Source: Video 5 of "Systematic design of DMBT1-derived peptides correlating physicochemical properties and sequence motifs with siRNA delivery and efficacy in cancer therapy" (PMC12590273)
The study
The authors design peptides based on the human protein DMBT1, mix them with siRNA to form non-covalent complexes, and test how these behave with cultured cancer cells.

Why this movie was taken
It is one of six movies, each with a different peptide. Here the peptide is HCRRGD, which includes an integrin-targeting RGD sequence. A375 human melanoma cells were incubated in suspension with the complexes for 30 min, washed, reseeded in medium with 2.5% serum and filmed on an IncuCyte (20x). Red: Alexa Fluor 555-labelled siRNA (50 nM). Green: GFP early endosome marker (BacMam). Single panel, fluorescence merged with bright field/phase. The printed clock runs from 0 h to 21 h 52 min; the caption states one image every 30 min, but the file has only about 24 distinct frames. Scale bar 200 µm; field 0.79 x 0.58 mm. The frames carry no peptide label; the peptide is taken from the caption.

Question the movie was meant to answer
Where is the siRNA signal relative to the cells and the early endosome marker, and does this change over time?

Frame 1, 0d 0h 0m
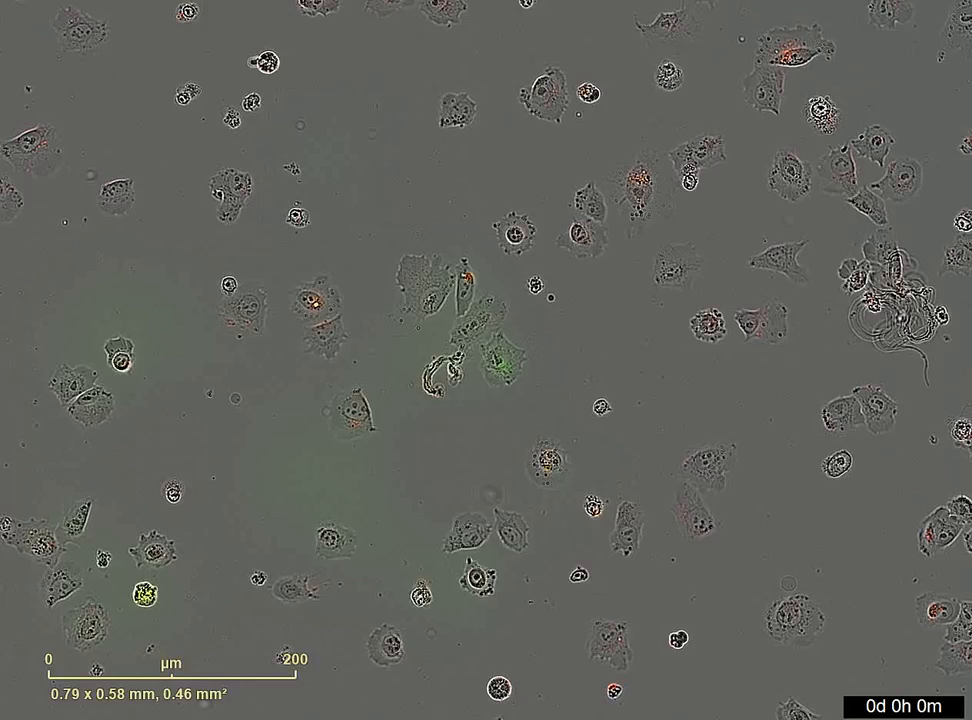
A375 melanoma cells carry siRNA that they met in suspension as non-covalent complexes with HCRRGD. The peptide's arginines probably bind both the siRNA backbone and anionic cell-surface sugars, while its RGD motif could engage integrins, which these cells also use to grip the substrate. Complexes taken up this way normally enter endocytic vesicles, pass through early endosomes and move toward late endosomes and lysosomes near the nucleus. Silencing requires some siRNA to escape into the cytosol, so the movie asks where the labelled siRNA sits and whether it moves.

At clock zero many cells have already attached and flattened with ruffled or pointed edges, so adhesion is well under way. Others remain round and refractile, which could mean late attachment, mitosis or death. Cells differ widely in siRNA load: a few hold dense clusters of puncta beside the nucleus, consistent with endocytosed cargo, while many have only faint specks, some along their margins, where bound and internalized complexes cannot be told apart. The early endosome marker is clear in very few cells, notably one spread cell near the centre, so colocalization cannot yet be judged across the population. One round cell is bright in both channels, but dying cells often autofluoresce, making it weak evidence for siRNA in early endosomes.

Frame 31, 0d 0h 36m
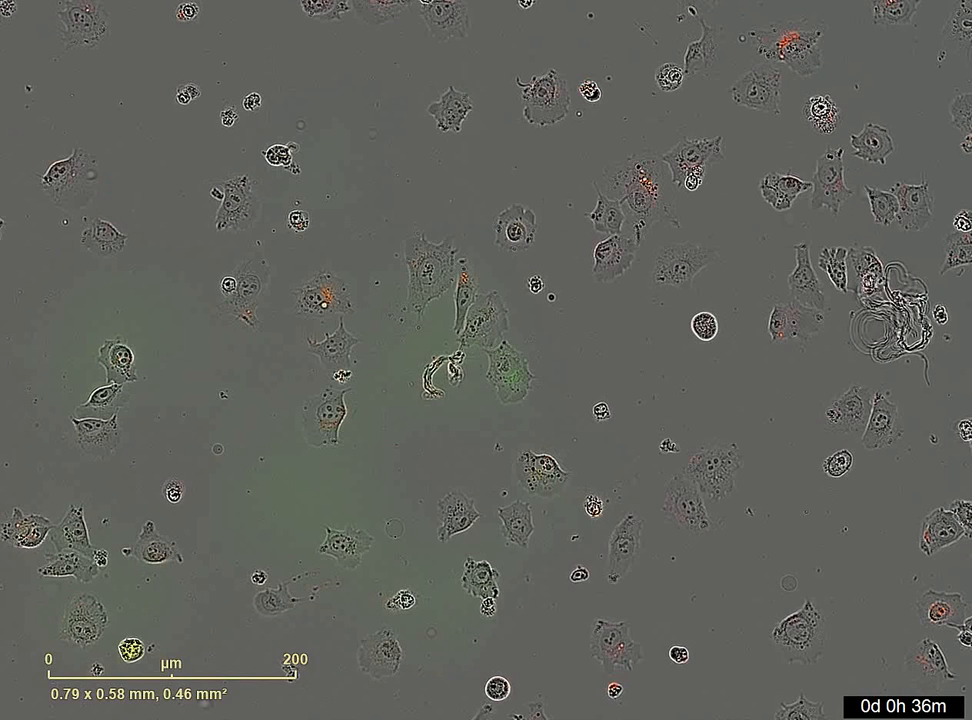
The melanoma cells are shifting from spreading to polarized crawling: several ruffled, disc-like cells now have points and tails, and contacting neighbours have pulled apart. Actin-driven protrusion against integrin adhesions probably powers this, so any RGD on the complexes has not visibly stopped the cells from gripping.

One migrating cell low in the field leaves thin, beaded strands behind it, with siRNA specks along them. These are probably retraction fibres carrying complexes stuck to the outer membrane or substrate, so some marginal signal was likely never internalized, although release in vesicles is also possible. In the heavily loaded cells, siRNA clusters remain beside the nucleus as the cells change shape, as expected for vesicles held near the microtubule-organizing centre.

The round cell bright in both channels has shifted about 45 µm without spreading, so it is probably loose and dying. The early endosome marker remains confined to very few cells, leaving colocalization unresolved.

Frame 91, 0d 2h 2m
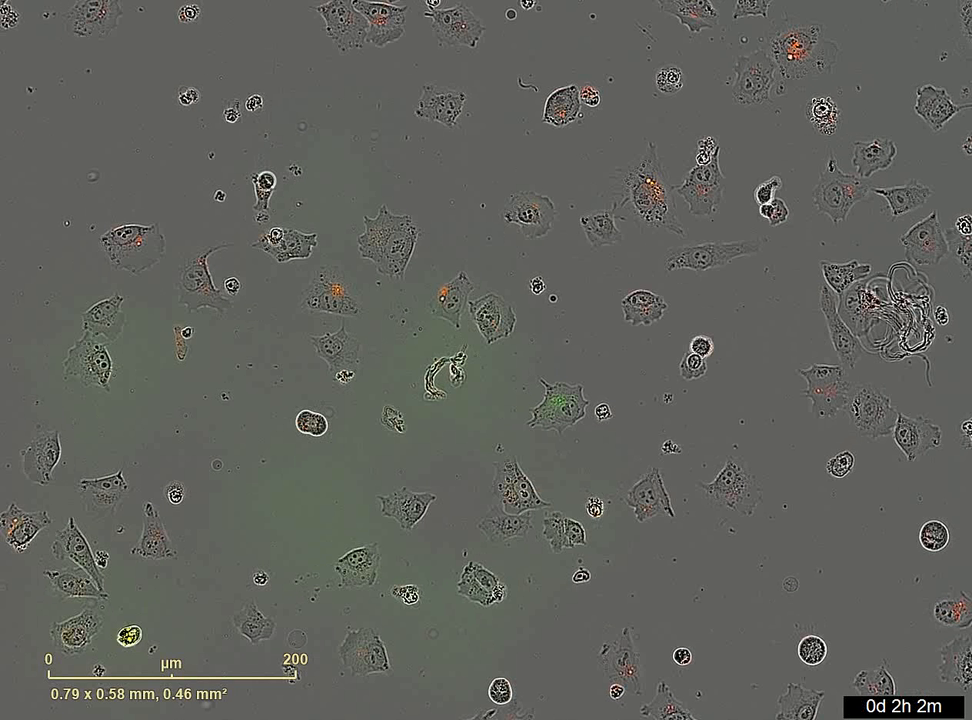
The melanoma cells are dividing while they process their siRNA cargo. A round cell right of centre pinched in two by 1 h 6 min, and one of the pair is now flattening again. It was therefore in mitosis, not dying, when it was round. The siRNA-bearing cell left of centre has rounded into a two-lobed shape, probably dividing too; if so, its daughters would share and dilute its cargo.

In several interphase cells, siRNA has moved from streaks or marginal specks into tighter clusters beside the nucleus, clearest in the heavily loaded cell at the upper right. This fits dynein carrying endocytic vesicles inward, though changes in cell shape also contribute. Discrete puncta mean most visible siRNA is probably still in vesicles. The clusters are also brighter than at 0 h, by roughly half at the upper right, but some labelled dead bodies brightened as well, so settling focus may explain this better than further uptake.

The central early endosome marker cell now gathers its marker beside the nucleus, with little siRNA there, but one lightly loaded cell cannot settle colocalization. The migrating cell has let go of its trail: the fibre joining them is gone, the beads remain stuck to the substrate, and their siRNA specks have faded, so that siRNA was probably left outside the cell.

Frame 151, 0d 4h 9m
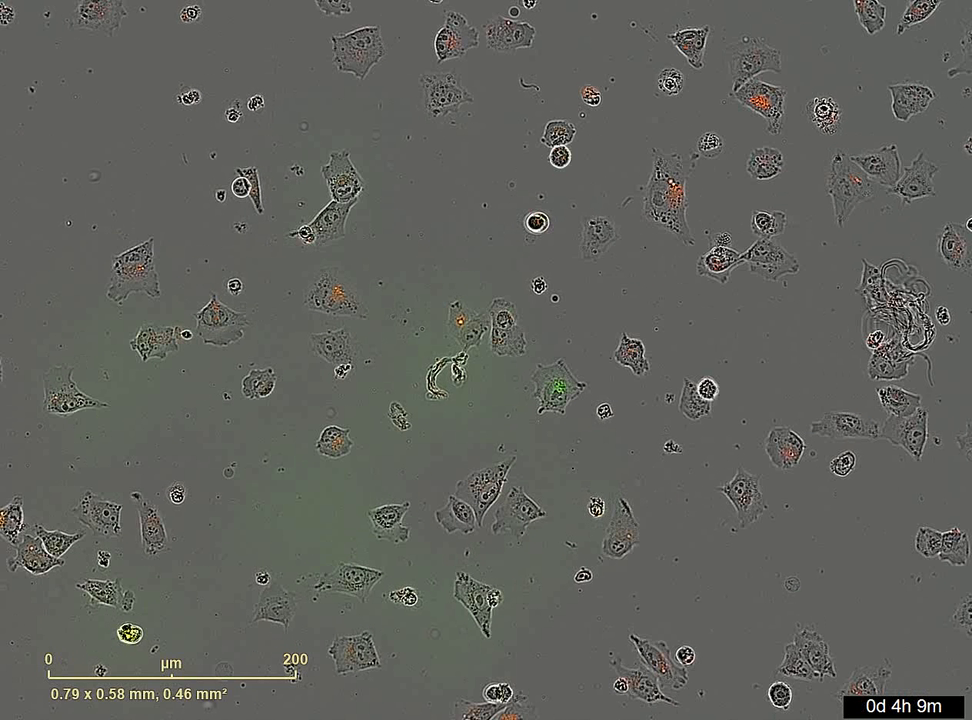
The melanoma cells are dividing one after another, and siRNA is being handed to daughters. The two-lobed cell left of centre did divide: its daughters have flattened and crawled apart, with siRNA clearer in one than the other, so vesicles may be shared unequally. Two round cells at the lower right have also become flattened pairs, and an siRNA-bearing cell above centre has just rounded, probably entering mitosis. In the pair right of centre, one partner is still round after two hours, so it may be arrested or dying, or that earlier division call may be wrong.

At left, a cell with almost no visible siRNA crawled onto a labelled fragment. The fragment is no longer separate, and specks now lie across the cell, suggesting engulfment or simple overlap.

Heavily loaded interphase cells keep discrete perinuclear puncta, consistent with late endosomes or lysosomes; no diffuse cytosolic signal is evident, though small amounts could escape unseen. The central cell's early endosome marker is now compact beside the nucleus, still with little siRNA.

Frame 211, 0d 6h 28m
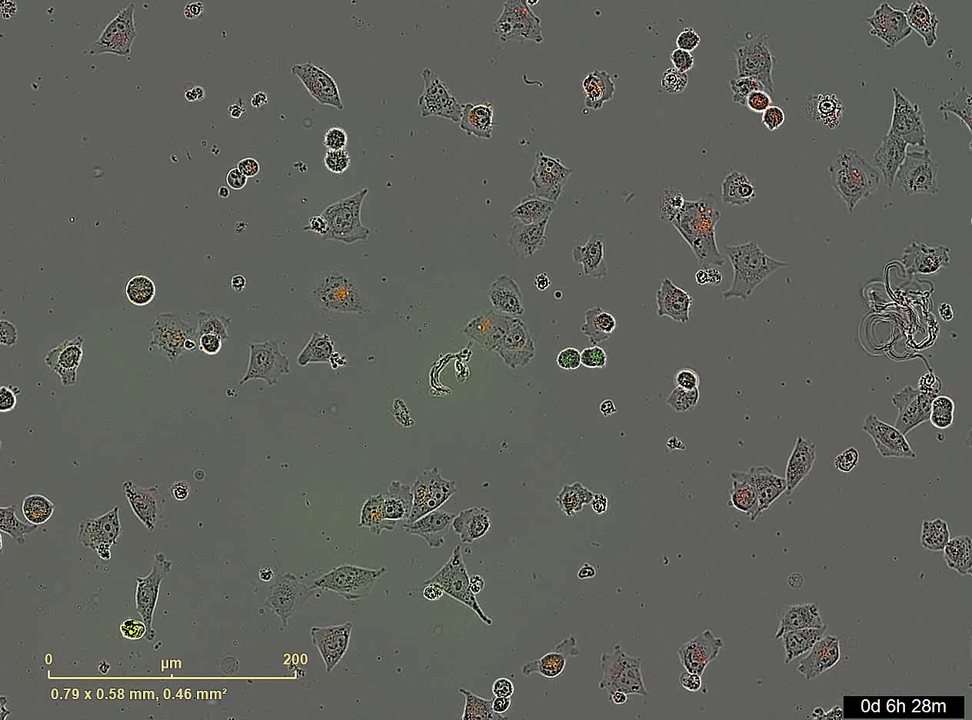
Mitosis is now breaking up the perinuclear endosome clusters and sharing them between daughters. The heavily loaded melanoma cell at upper right, still spread at 5 h 4 min, has become two round daughters with siRNA signal throughout both. Their shares look fairly even, so the unequal split suggested earlier is not a rule. The wider spread probably reflects the spindle replacing the interphase microtubule array that gathers vesicles; rounding also stacks vesicles in depth, so it is not evidence of cytosolic release.

The central early endosome marker cell divided too, after its marker had loosened from the nucleus, and both daughters carry scattered marker with little siRNA. The siRNA cell that had rounded above centre is now probably a flattened pair.

Below the upper edge, a crawling cell appears to have moved onto a round labelled body, again engulfment or overlap. The round partner right of centre has still not spread, favouring arrest or death.

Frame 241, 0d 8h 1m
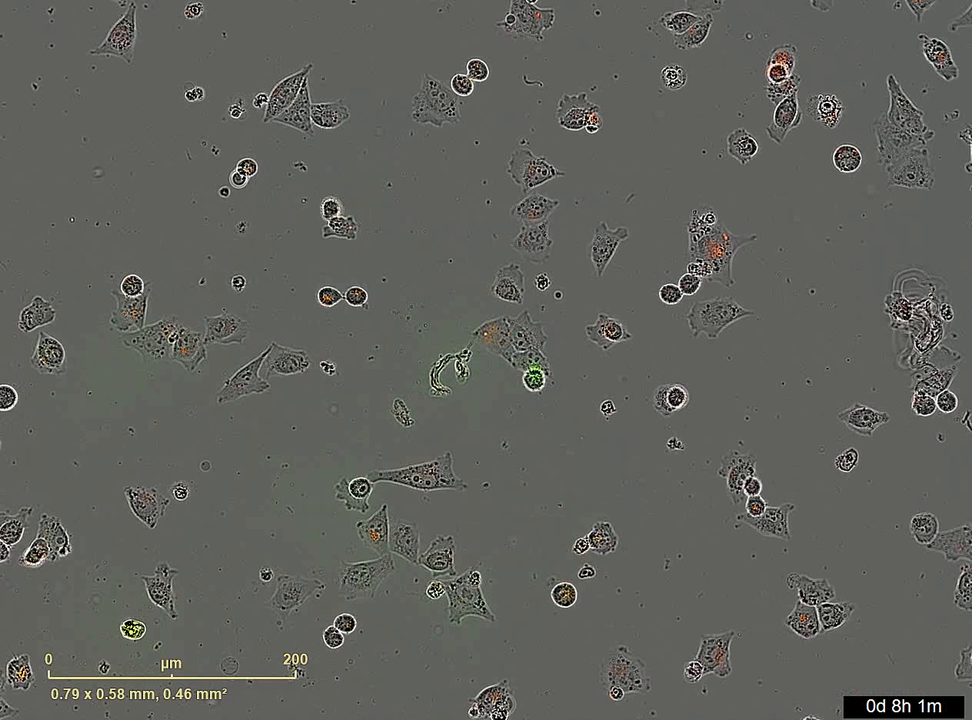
Division keeps partitioning the siRNA-containing vesicles. The melanoma cell left of centre that had a dense perinuclear cluster is now two round daughters, both carrying signal. A lightly labelled cell right of centre has also become a round pair with only faint specks, so division lowers the load per cell without removing the large differences between lineages. A spread siRNA cell at the upper right has probably rounded for mitosis too. By contrast, the large loaded cell right of centre has stayed in interphase and keeps its puncta beside the nucleus, consistent with retention in late endosomes or lysosomes.

The early endosome marker daughters have shifted to the neighbouring cell cluster. One appears to be flattening, while the other stays round and brightly marked. Neither shows clear siRNA signal, so overlap remains untested.

Below the upper edge, the labelled body suspected of being engulfed now sits at the crawling cell's margin, favouring attachment or overlap over engulfment.

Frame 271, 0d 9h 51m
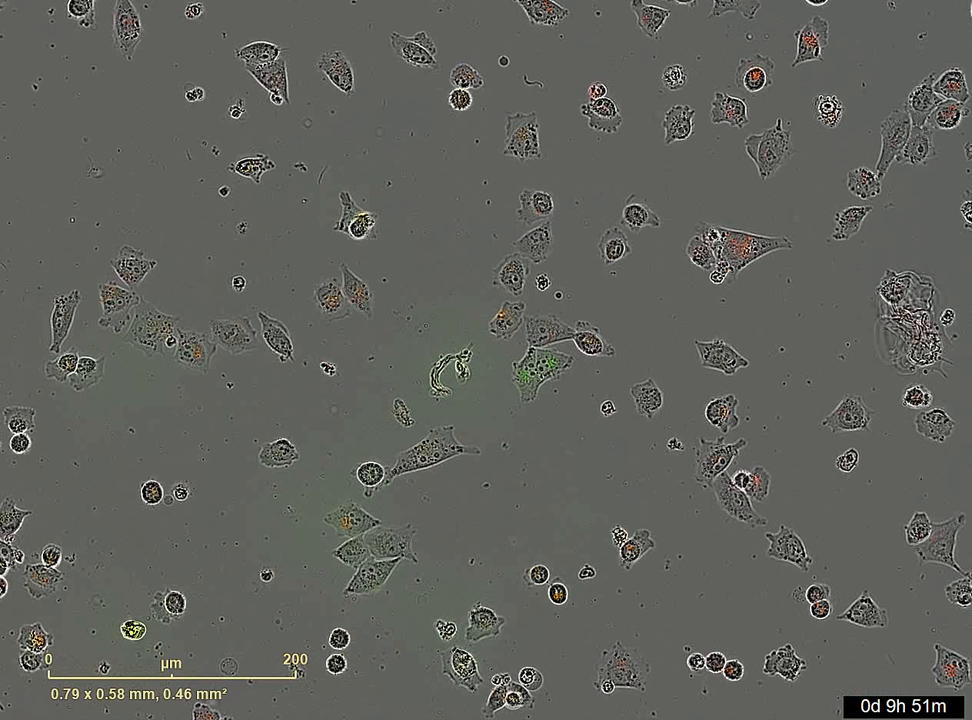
The melanoma cells are leaving mitosis and reassembling their endosome clusters. The round siRNA pair left of centre has flattened into two separate cells, and the cargo has regathered in both, more tightly in one. Their total signals are close, about 55 to 45, and together come to roughly 85% of the mother's at 6 h 28 min, so division has shared the cargo with little loss. This fits rebuilding of the interphase microtubule array, and suggests that the spread signal at division was temporary rather than cytosolic release. The cell that rounded at the upper right has probably become two flattening daughters, both with specks. Low in the field, a labelled round cell has become a labelled pair, so dilution by division continues.

The large loaded cell right of centre has polarized into a long taper, and its siRNA now forms a looser, still punctate field near the nucleus.

The early endosome marker daughters have respread together, each already with a marker patch near its nucleus and little siRNA. The siRNA cluster in their neighbour carries some weak signal in the marker channel, but so do other clusters in this part of the field, where diffuse background in that channel is higher. It is therefore poor evidence for siRNA in early endosomes, and clear marker and heavy siRNA load remain in different cells. Below the upper edge, the labelled body still sits outside its probable host, further favouring attachment.

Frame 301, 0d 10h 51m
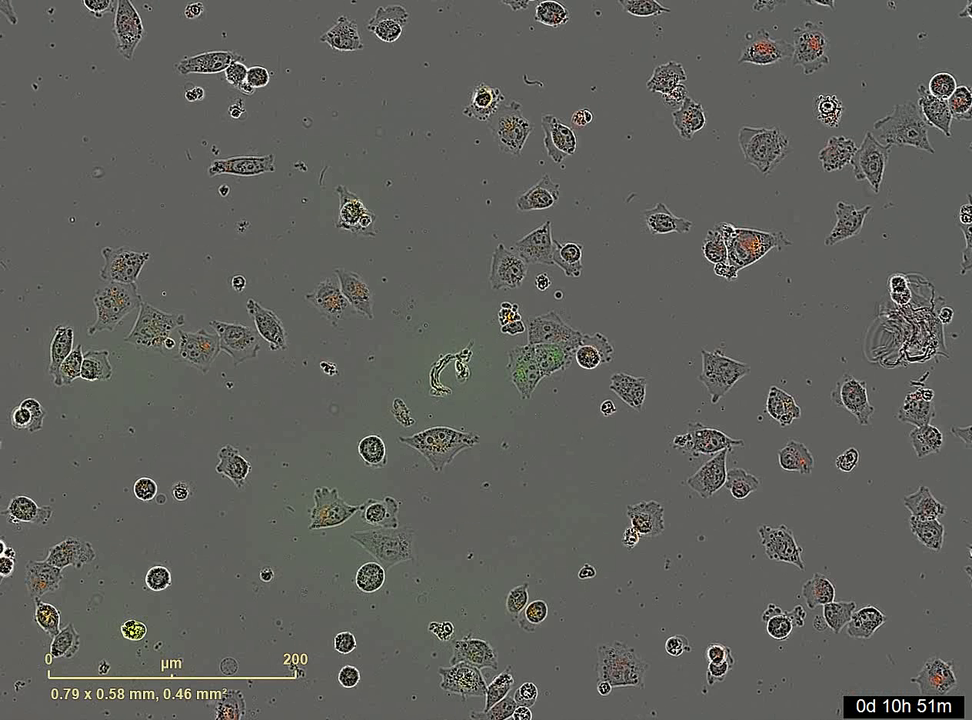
One siRNA-rich melanoma cell is probably dying: the neighbour of the early endosome marker daughters, spread an hour ago, has collapsed into a cluster of blebs with its siRNA concentrated inside. This fits apoptosis, with caspase-driven actomyosin contraction, although blebbing during division is possible. Its bright cargo now partly reflects shrinkage. Other heavily loaded cells remain spread, so this one event cannot be blamed on the complexes.

The large loaded cell right of centre has pulled in its taper, and its siRNA has tightened into a punctate cluster beside the nucleus, so the looser field seen earlier probably followed cell shape rather than cargo release. The marker daughters keep one early endosome patch each, still with little siRNA, and a second siRNA-bearing neighbour has rounded against one of them.

Division probably continues, as a cell in the cluster below centre has rounded up. Below the upper edge, the labelled body now lies just off its former partner's edge, which argues strongly against engulfment.

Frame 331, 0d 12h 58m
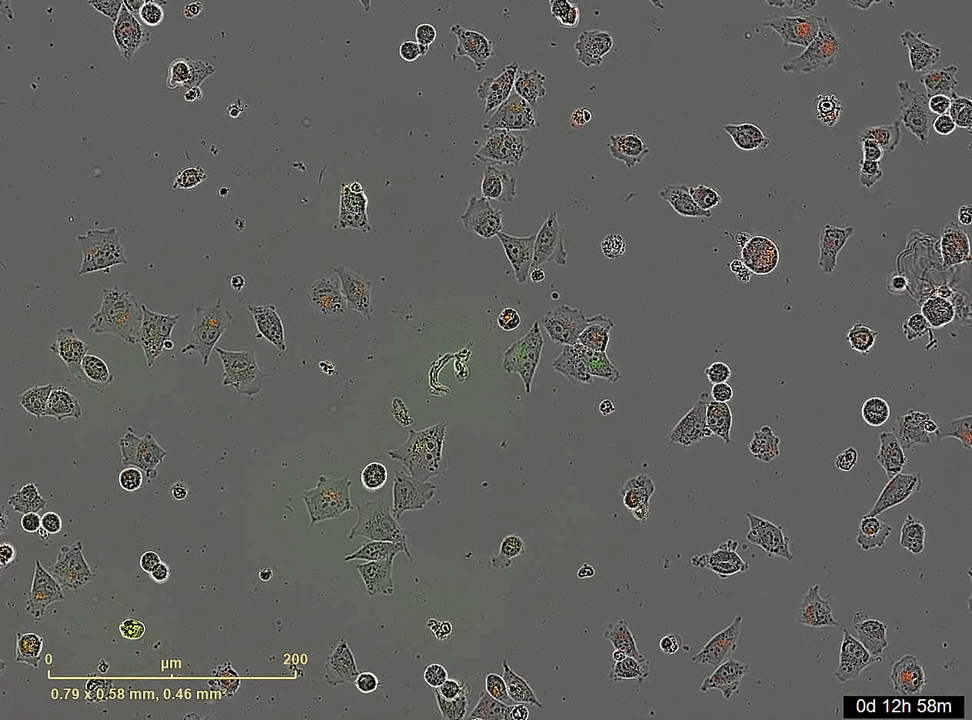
The large siRNA-loaded melanoma cell right of centre, in interphase until now, has probably entered mitosis. It has rounded into a smooth sphere, and its perinuclear cluster has broken into puncta spread through the cell. As in earlier divisions, loss of the interphase microtubule array and stacking in depth explain this better than cytosolic release. The sphere is about 30 µm across, against roughly 22 µm for the round cell below it, so this cell may be polyploid; detachment or swelling before death remains possible until it divides.

Division is widespread: a round cell at lower left has become a touching pair, and new round pairs with little siRNA appear elsewhere. The blebbing siRNA-rich cell is now a compact round body that has not respread, which strengthens the case for death.

The early endosome marker daughters have separated, one polarizing as it moves away. Their marker is still punctate with little siRNA, while the siRNA-bearing neighbour lacks clear marker, so colocalization stays untested.

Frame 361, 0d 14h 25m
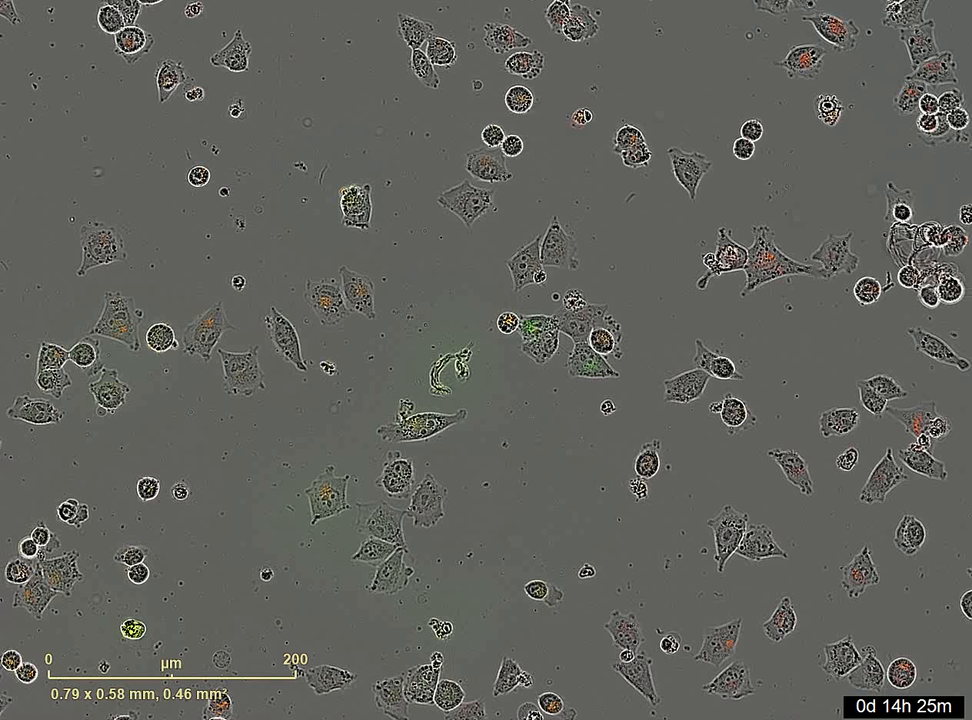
The large siRNA-loaded melanoma cell right of centre has probably completed mitosis, which argues against the detachment or death considered earlier. Two siRNA-bearing cells now touch where the sphere was: one has flattened and gathered puncta near its nucleus, while the other is still partly rounded, with fainter specks and the clump of dead-cell debris that had been stuck to the mother. Together they carry about as much signal as the mother did at 10 h 51 min, split roughly three to one, so they may have inherited unequal shares, though their different thickness also affects brightness. The quick return to a cluster fits rebuilding of the microtubule array and retention in vesicles.

At the upper right, the two adjacent loaded cells have crawled apart, each keeping a compact perinuclear cluster. Elsewhere division continues: a tapered cell has become a round pair with little siRNA, and a loaded spread cell near the lower right corner has rounded, probably for mitosis.

One early endosome marker daughter now has a denser marker patch and overlaps an unmarked cell. Their siRNA-bearing neighbour has rounded again, as it had at 10 h 51 min, so division is possible but not assured; where it presses against a marker cell, overlap could mimic colocalization.

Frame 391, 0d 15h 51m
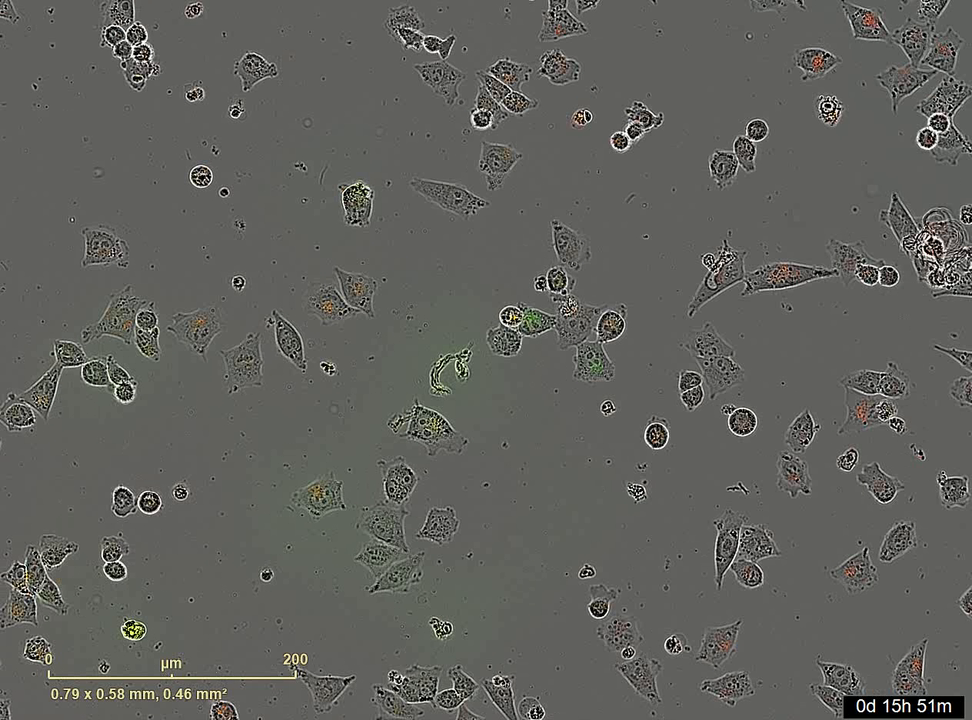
The melanoma cells are finishing one round of division as others begin, with the siRNA still held in vesicles. Right of centre, the slower partner of the newly divided loaded pair has now spread into a tapered cell, supporting mitosis. It still shows fainter specks than its sister now that both are flat, so unequal inheritance looks more likely than a thickness effect. It also still carries the mother's clump of dead-cell debris, with one clear compartment beside it. The sister has become spindle-shaped and its puncta have loosened around the nucleus, probably following the shape change. Nearby, a labelled round cell is now a touching pair with specks in both.

The loaded sphere near the lower right corner has respread with two separate siRNA clusters, one denser than the other, so it has probably become two overlapping daughters.

One early endosome marker cell appears smaller because the unmarked cell that overlapped it at 14 h 25 min has pulled away; it now touches that cell and the compact body of the siRNA-rich cell that blebbed at 10 h 51 min. The other marker cell keeps a compact perinuclear patch. Their siRNA-bearing neighbour is still round and unpaired, making mitosis less certain, and clear colocalization is still absent.

